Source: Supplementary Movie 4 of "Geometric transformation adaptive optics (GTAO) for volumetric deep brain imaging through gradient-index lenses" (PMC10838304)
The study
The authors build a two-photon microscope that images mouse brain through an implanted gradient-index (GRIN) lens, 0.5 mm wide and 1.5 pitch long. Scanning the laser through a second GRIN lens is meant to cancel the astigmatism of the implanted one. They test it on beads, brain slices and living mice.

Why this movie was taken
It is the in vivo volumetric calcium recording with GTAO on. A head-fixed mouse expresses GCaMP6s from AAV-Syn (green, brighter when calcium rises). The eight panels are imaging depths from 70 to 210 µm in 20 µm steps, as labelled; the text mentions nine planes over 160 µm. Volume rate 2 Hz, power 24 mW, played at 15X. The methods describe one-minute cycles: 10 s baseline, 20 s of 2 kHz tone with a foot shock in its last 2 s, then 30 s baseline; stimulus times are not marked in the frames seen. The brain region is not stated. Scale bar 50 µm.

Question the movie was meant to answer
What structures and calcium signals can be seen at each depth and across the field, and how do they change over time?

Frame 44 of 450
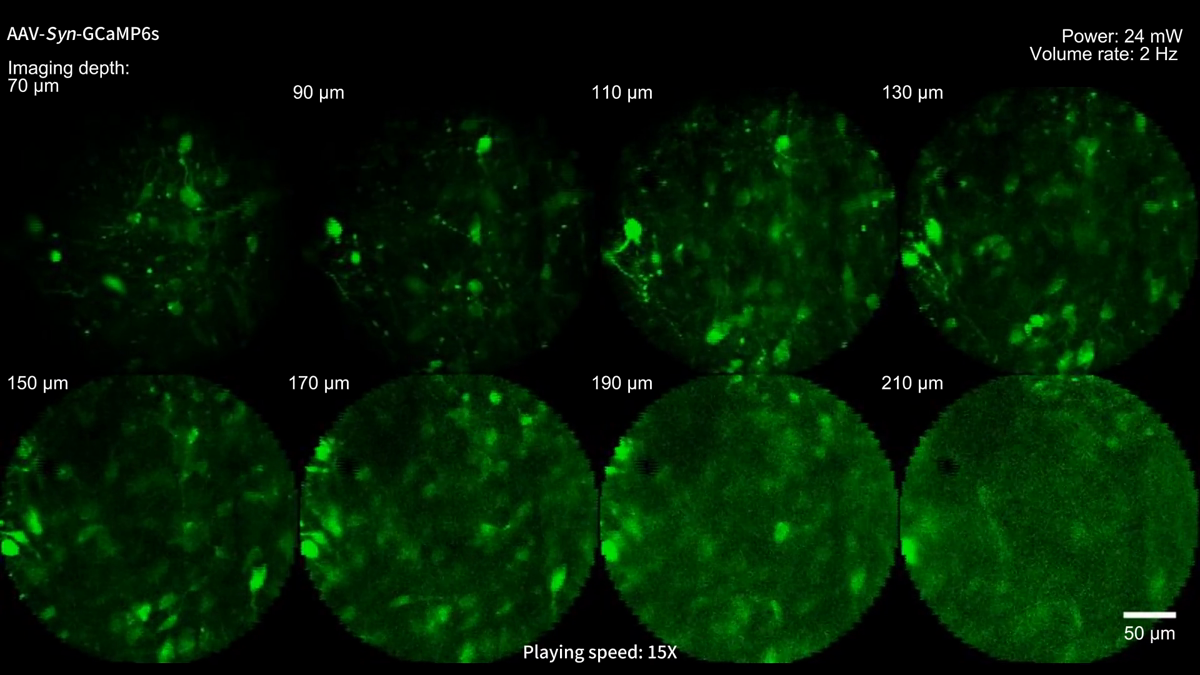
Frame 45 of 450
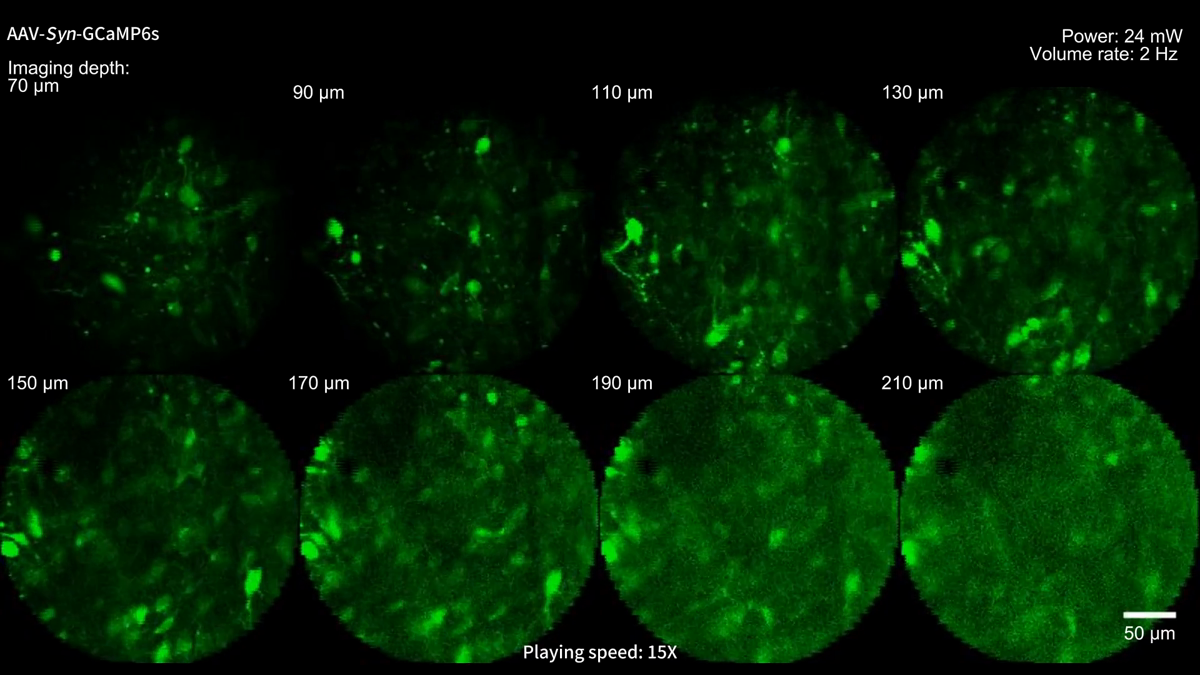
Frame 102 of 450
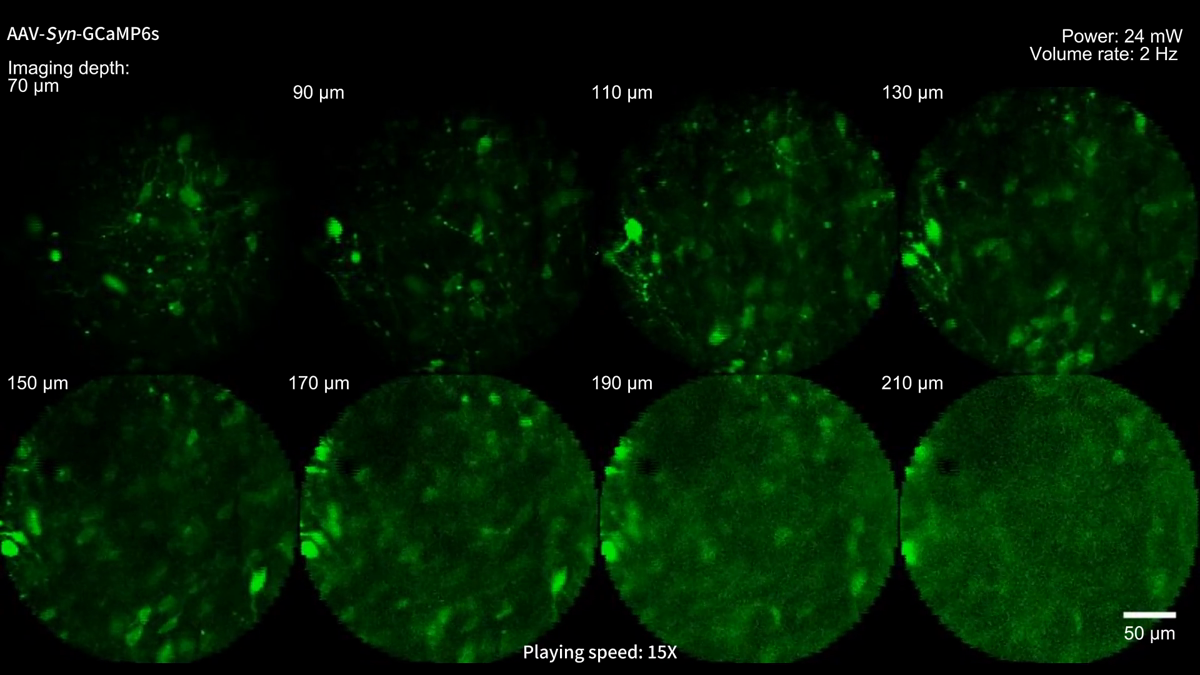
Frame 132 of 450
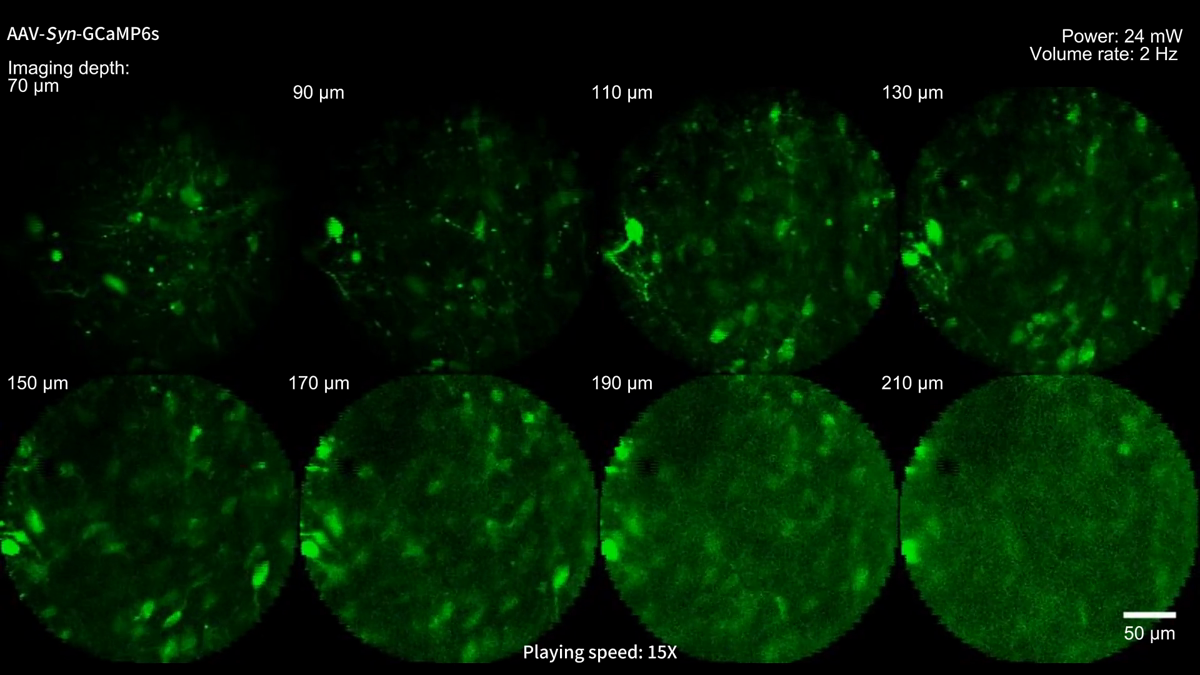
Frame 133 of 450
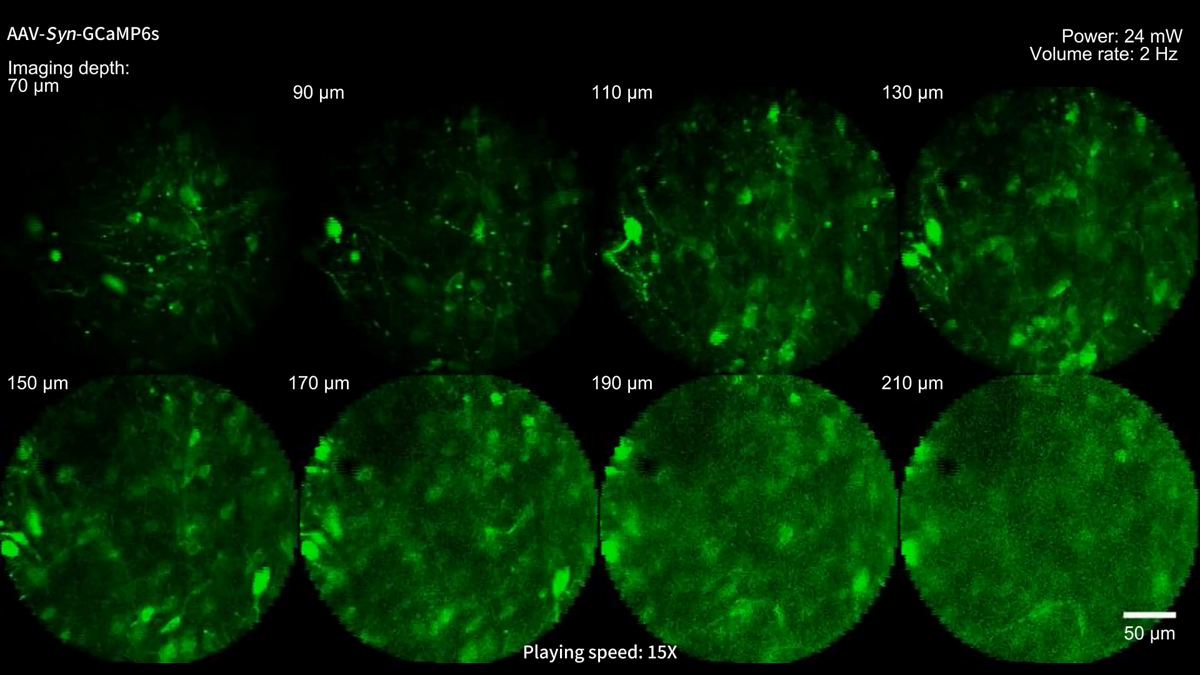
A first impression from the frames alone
Five movement episodes recur every ~91 frames, which fits five protocol cycles if the true volume rate is 1.5 Hz and the shock drives the movement. Seen: the tissue slides start near frames 40, 131, 226, 312 and 403 (gaps 91, 95, 86, 91). The file has 450 frames, exactly 5 x 90. Arithmetic: at the labelled 2 Hz, 90 frames is 45 s, which does not fit the 60 s cycle. If 90 frames is one 60 s cycle, the slides begin about 27–31 s into each cycle, around the planned shock at 28–30 s. Inference: the slides are shock-evoked movements, and either the cycle was shorter than stated or the effective volume rate is 1.5 Hz, so every duration in the notes would be a third longer. It is also possible that the mouse moves on its own rhythm or that the start of the file was aligned by chance. The broad rises do not share one cycle phase, so a tone response is not shown.

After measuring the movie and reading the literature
Brain tissue slides around each foot shock
In one mouse the imaged brain tissue slid sideways in all five one-minute cycles, peaking just after the planned foot shock, and the recording only looks slower than stated because the published movie appears to lack one volume in four.

What cannot be tested comes first: there is no shock log, time stamp or unshocked session for this mouse, so the cause of the movement is inferred.

A head-fixed mouse hears a tone and gets a foot shock once a minute while deep neurons are filmed through a GRIN lens. The first reader saw five tissue slides about 91 frames apart and proposed shock-driven movement and a 1.5 Hz volume rate. The slides are real, the shock link is likely, and the 1.5 Hz acquisition is very probably wrong.

In one recording of one animal, large displacement occurs in 5 of 5 cycles at 70-130 µm depth and, after better registration, at all four planes from 150 to 210 µm. It is about 6-14 µm at 110-130 µm depth and larger deeper, where the biggest values are rough. At 90-130 µm, 82-86% of displacement falls 26-40 s into the cycle, against 23-24% by chance.

The rate can be read from the pixels. Every third step between file frames is about twice as large in median squared difference, like a step across two volumes, with no sign of blending. The excess appears in 86 of 149 triplets, against 22-27 of 148 at other phases; single triplets are noisy. One missing volume in four makes 600 volumes at 2 Hz: 300 s, five one-minute cycles. Timing this movie as frames divided by two gives durations a quarter too short.

The paper already shows those cycles. Fig. 5i plots calcium traces over five tone bands and five shock lines in about 300 s and prints 2 Hz. Several movie peaks match it by eye. Brightness steps up at the first tone and at 2 of 5 shock onsets.

On that clock displacement at 90-130 µm peaks 30.5-32 s into all five cycles, just after the planned shock at 28-30 s. Against a simple shock reflex, movement starts at 26-27 s in two or three cycles, including the first, before any plotted shock. Jitter, chance or a late-tone reaction are all open. Post-shock brightening is also uneven, nearly absent in cycle 3.

Movie 3 lacks such jumps but may be corrected; Movie 2 is a structural stack. Methods say recordings were registered, yet this movie moves, and no figure or supplement seen plots the displacement.

That shocks can shift the imaged field is already stated for head-fixed fear conditioning. What is left is local: the size and timing in this file, a missing-volume caution, and a reason to treat calcium peaks right after shock with care.

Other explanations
(1) True 1.5 Hz acquisition: predicts equal steps; the period-3 doubling speaks against it. About 0.03. The reader's practical point stands: durations are a third longer than frames/2. 
(2) Contiguous 2 Hz with about 45 s cycles: same failure, and Fig. 5i shows 60 s cycles. About 0.01. 
(3) Spontaneous movement on its own rhythm: 82-86% of displacement falls in 14 of 60 s and peaks repeat within 1.5 s at 90-130 µm. About 0.04; no unshocked control. 
(4) Late-tone or anticipatory movement: early starts in 2-3 of 5 cycles, but cycle 1 is one of them, and 26-28 s holds only 7-8% of displacement. About 0.1 as explanation of the early part; timing jitter is equally possible. 
(5) Brightening cells mimicking a shift: realigned deep frames match the pre-shock image (0.53-0.88 at the peak frames) and fields shift together by eye, so the shift is real. Brightening, axial motion or within-frame distortion may still contribute to the loss of match at 130 µm (0.91 to 0.10-0.39). Under 0.03. 
(6) Codec cause of period 3: step size equals a true two-volume step and noise is phase-independent. About 0.02.

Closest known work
Nearest: PMC12173461 (opened by keyword), head-fixed fear conditioning: states that abrupt movements such as those from a shock can change fields of view. Same: shock moves the field in imaging or recording. Left here: sizes and timing at eight depths through one GRIN lens, in one mouse. 
PMC7318612 (opened by keyword): motion artefacts inevitable in behaving mice, axial shifts of several µm; locomotion, cortex, no shock. 
PMC5327464 (opened by keyword): lateral motion tied to locomotion onset, median 1.8 µm; smaller and not shock. 
PMC12048154 (abstract only): GRIN aberration correction, not motion.

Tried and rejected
1.5 Hz acquisition. Duplicate or blended frames: none found. Folds at 60, 75, 120 frames: poor. Tone-onset rise in every cycle: no; at 130 µm 10-16 s over 4-10 s is 1.26, 1.04, 1.00, 1.30, 0.99. Uniform post-shock calcium rise: no; 1.20, 1.98, 1.03, 1.18, 1.52, near zero in cycle 3, and confounded by movement. First registration at 150-210 µm against a whole-movie median was noisy and was replaced by; its control (+8 px read as -9 to -9.5) includes the frames' own 1-1.5 px offset. My earlier statement that cycles 1, 2 and 4 start early mixed two criteria; only cycles 1 and 4 are early on both. A check failed on a software argument. Searches 22, 23 and 26 gave nothing relevant.

